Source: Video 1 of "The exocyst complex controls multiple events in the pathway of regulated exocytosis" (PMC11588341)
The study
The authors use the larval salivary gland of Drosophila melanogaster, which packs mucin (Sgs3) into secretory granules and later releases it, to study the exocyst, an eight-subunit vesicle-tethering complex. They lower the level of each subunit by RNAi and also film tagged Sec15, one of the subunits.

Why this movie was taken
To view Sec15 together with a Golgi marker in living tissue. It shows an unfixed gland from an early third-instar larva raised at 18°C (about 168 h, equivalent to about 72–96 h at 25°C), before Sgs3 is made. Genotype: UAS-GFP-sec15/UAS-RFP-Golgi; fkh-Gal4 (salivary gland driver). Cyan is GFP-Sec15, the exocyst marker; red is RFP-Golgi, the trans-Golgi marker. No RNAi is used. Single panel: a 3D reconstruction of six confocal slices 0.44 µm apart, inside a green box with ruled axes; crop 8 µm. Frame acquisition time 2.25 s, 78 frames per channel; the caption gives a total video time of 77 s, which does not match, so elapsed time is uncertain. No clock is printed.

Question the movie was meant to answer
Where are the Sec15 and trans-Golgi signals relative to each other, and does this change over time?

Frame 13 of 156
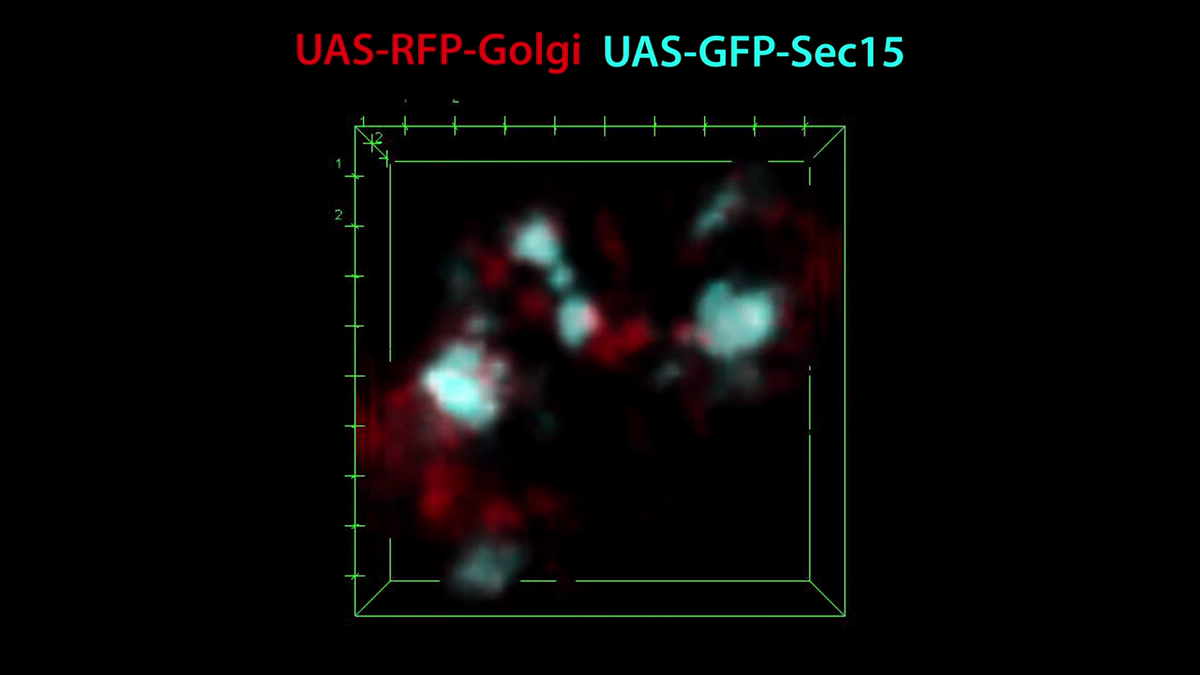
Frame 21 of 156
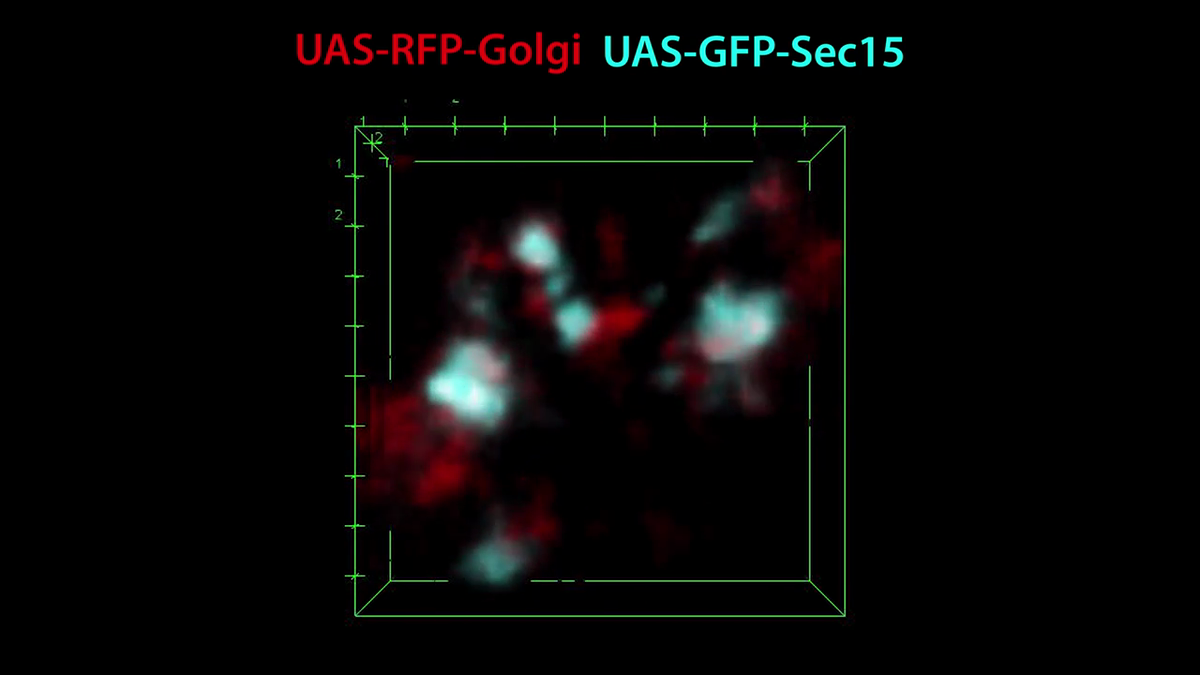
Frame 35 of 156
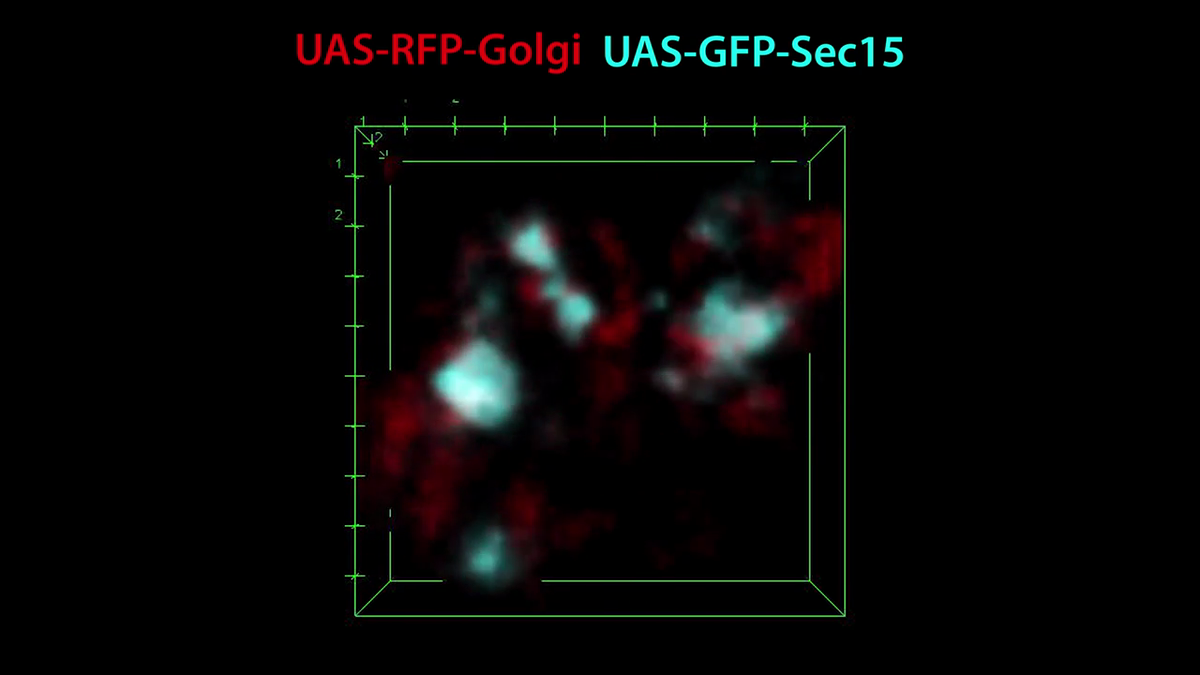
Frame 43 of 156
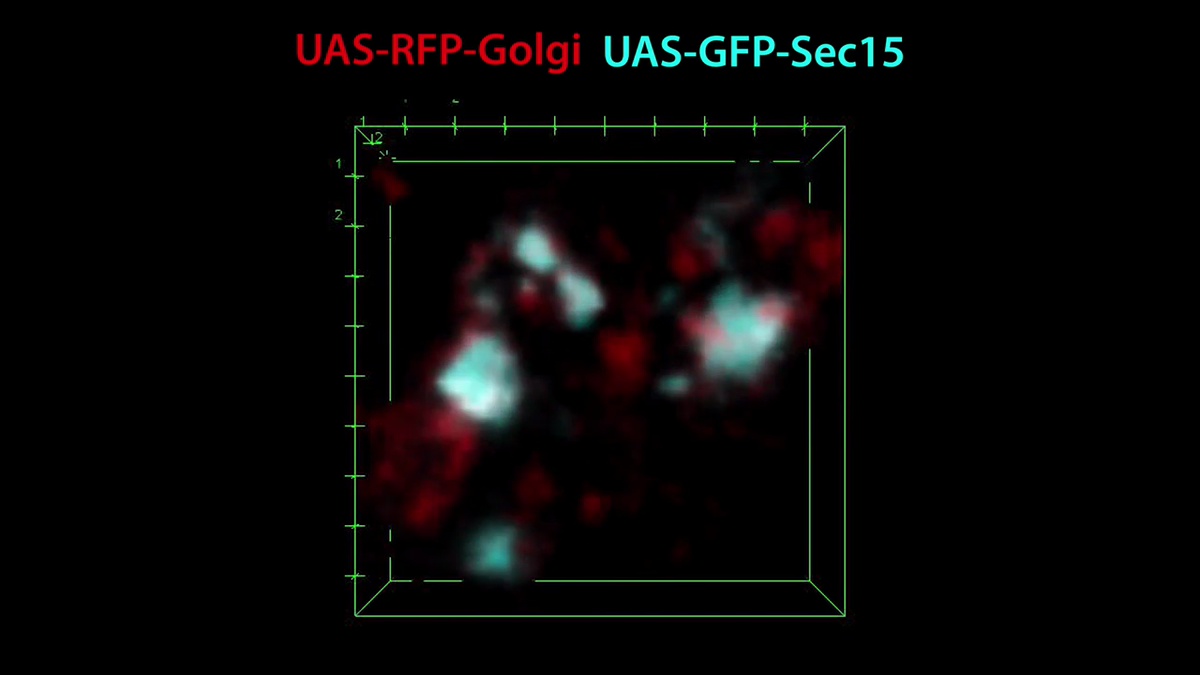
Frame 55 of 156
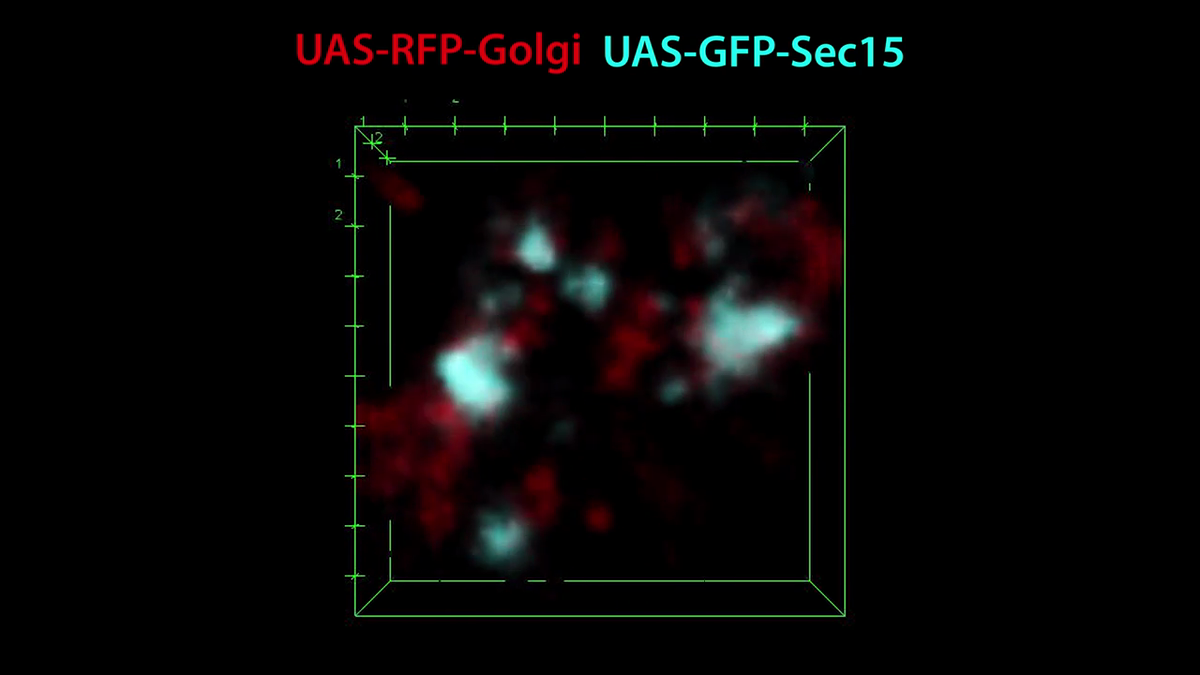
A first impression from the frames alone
The Sec15 chain shortens as its trans-Golgi partner detaches, like a recoil. Seen: while the Golgi element touches or nearly touches the lower Sec15 body (frames 1-35), the chain is long and its middle link is resolved. Between 35 and 43 the Golgi element moves away from the chain. Over the same interval the lower Sec15 body moves the opposite way, toward the upper body, and the middle link merges. My rough estimate of the end-to-end length is about 1.6-1.7 µm early and 1.3-1.4 µm at frame 43, and the chain partly lengthens again later. The notes treat the merger and the detachment as separate events. Inference: the contact may carry load, with the Golgi pulling on an elastic or tethered row of Sec15 bodies that relaxes on release. If so, this is better evidence for a physical link than adjacency alone. It is one event, and a tilt in depth could also shorten the chain.

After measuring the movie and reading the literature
Sec15 chain swings as neighbouring Golgi departs
In one event in one living fly gland cell, a short row of Sec15 spots shortened and swung round as a neighbouring piece of Golgi moved away, but the direction of motion does not fit a stretched link simply snapping back.

The deciding tests, depth tracking and cutting or unloading the contact, cannot be run on this single-view movie, so cause is untested. What is seen is one event in one chain in one cell.

The row of Sec15 spots does shorten as its Golgi neighbour leaves. Among 77 distinct images, the distance between upper and lower bodies falls from about 85 px at frames 20-24 to 60 px at frame 50, roughly 1.7 to 1.2 µm, while the lower body's distance to the Golgi element grows from 43 to 87 px. The two move in nearly opposite directions, cosine -0.89, and the upper body stays put, which rules out drift.

Simple recoil predicts that, on release, the lower body retreats from the contact and along the chain. At the final opening it does neither cleanly: its motion along the old contact axis is between -4 and +1 px, and it moves at least as far across the chain as along it, turning the chain. The shortening had begun about six images earlier.

Some measurements favour coupling. The largest shortening step of the movie, at frames 24-26, follows a first small gap and points along the chain. The lower body had been carried downward early in the contact. Of three gap openings in the movie, two were followed by shortening, and after frame 96 the lower body did retreat from the Golgi, though they were not touching and the Golgi hardly moved. No opening shows the whole pattern. Strongly opposed motion occurs in 10-21% of time windows, so it is not rare, and the two distances share the lower body.

The best-supported reading is that the lower body swings around the upper one while the Golgi element, which dims and reforms as a streak, remodels and drifts. Tilt in depth could add to the apparent shortening; about 1.1 µm would be enough in a 2.2 µm stack, but the dimming that might show it comes mostly later. The merged link is a passing overlap.

The paper uses the video for association only; Figures 5, 6 and 10 and the response image on scoring contain no dynamics. None of the four other movies opened films these two markers over time. Attachment to and separation from Golgi stacks are already described for Drosophila recycling endosomes. What is left is a swing and shortening of one Sec15 row at one separation, an ordinary kind of event with weak hints of a sideways mechanical link.

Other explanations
1. Elastic recoil after a Golgi pull (the reader's idea), about 12%. For: the items listed as against above, plus opposed motion at the final opening (cosine -0.88 to -0.97). Against: no retreat along the contact axis at frame 36, swing as large as shortening, no second opening with the full pattern. A sideways pull from below would fit the direction but is not shown.
2. Tilt of a constant-length chain as sole cause, about 15%; geometry allows it, one view cannot test it.
3. Middle link merging into L and moving its centroid, under 10% as main cause: L's lower edge rose too (y 344 to 307, frames 24-50) and chain signal was mostly kept to frame 44 (497 to 463).
4. Drift or rendering change, under 3%: U moved 3 px while L moved 32 px.
5. Chance or built-in correlation: U-L and L-G share L. Before frame 124, strongly opposed motion (cosine below -0.8) occurs in 10-21% of windows, so it is not rare; but of overlapping windows in which L-G grows more than 15 px, the chain shortens more than 5 px in 5 of 7, 8 of 15 and 10 of 17 (lags 4, 8, 12), which leans toward coupling, though they are not independent. After frame 50 vertical moves of L and G correlate positively (0.42-0.53).
Rivals can combine; the figures do not sum to one.

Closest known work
Nearest: PMC7202783 (opened): recycling endosomes beside the trans-Golgi in sea urchin; its abstract says that in Drosophila and HeLa cells their separation from and association with Golgi stacks are often observed (citing Fujii 2020, not opened). Same: a trans-Golgi neighbour attaching and detaching. Differs: Rab11 marker, no chain length or force. Whether these Sec15 bodies are recycling endosomes is untested; Sec15 is called a Rab11 effector in PMC8214760 (abstract only).
PMC4674899 (opened): elastically tethered endosomes jump back when motors detach. Same: recoil idea. Differs: 150 frames per second, laser-induced tether, recoil parallel to the microtubule track.
PMC7322076 (abstract only): capture and release of ER exit sites by plant Golgi.
PMC11588341 (source, opened): association only.
Left as new: only the shortening and swing of a Sec15 row at one separation, without a shown cause.

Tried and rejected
- Retreat along the contact axis at frame 36: absent. At frame 96: present, but without contact or Golgi movement.
- My first claim that there was no quick step: wrong; the 24-26 step is the largest shortening step, although an opposite step of +9.0 px occurs at 104-106.
- My first claim of no downward motion of L during contact: narrowed; L moved down in frames 4-18 but hardly in 18-24.
- Late tracker jump in L-G after frame 124: red stays near L, so not used as an event.
- Stable link merger, drift: rejected.
- Other movies: no Sec15-Golgi time-lapse.

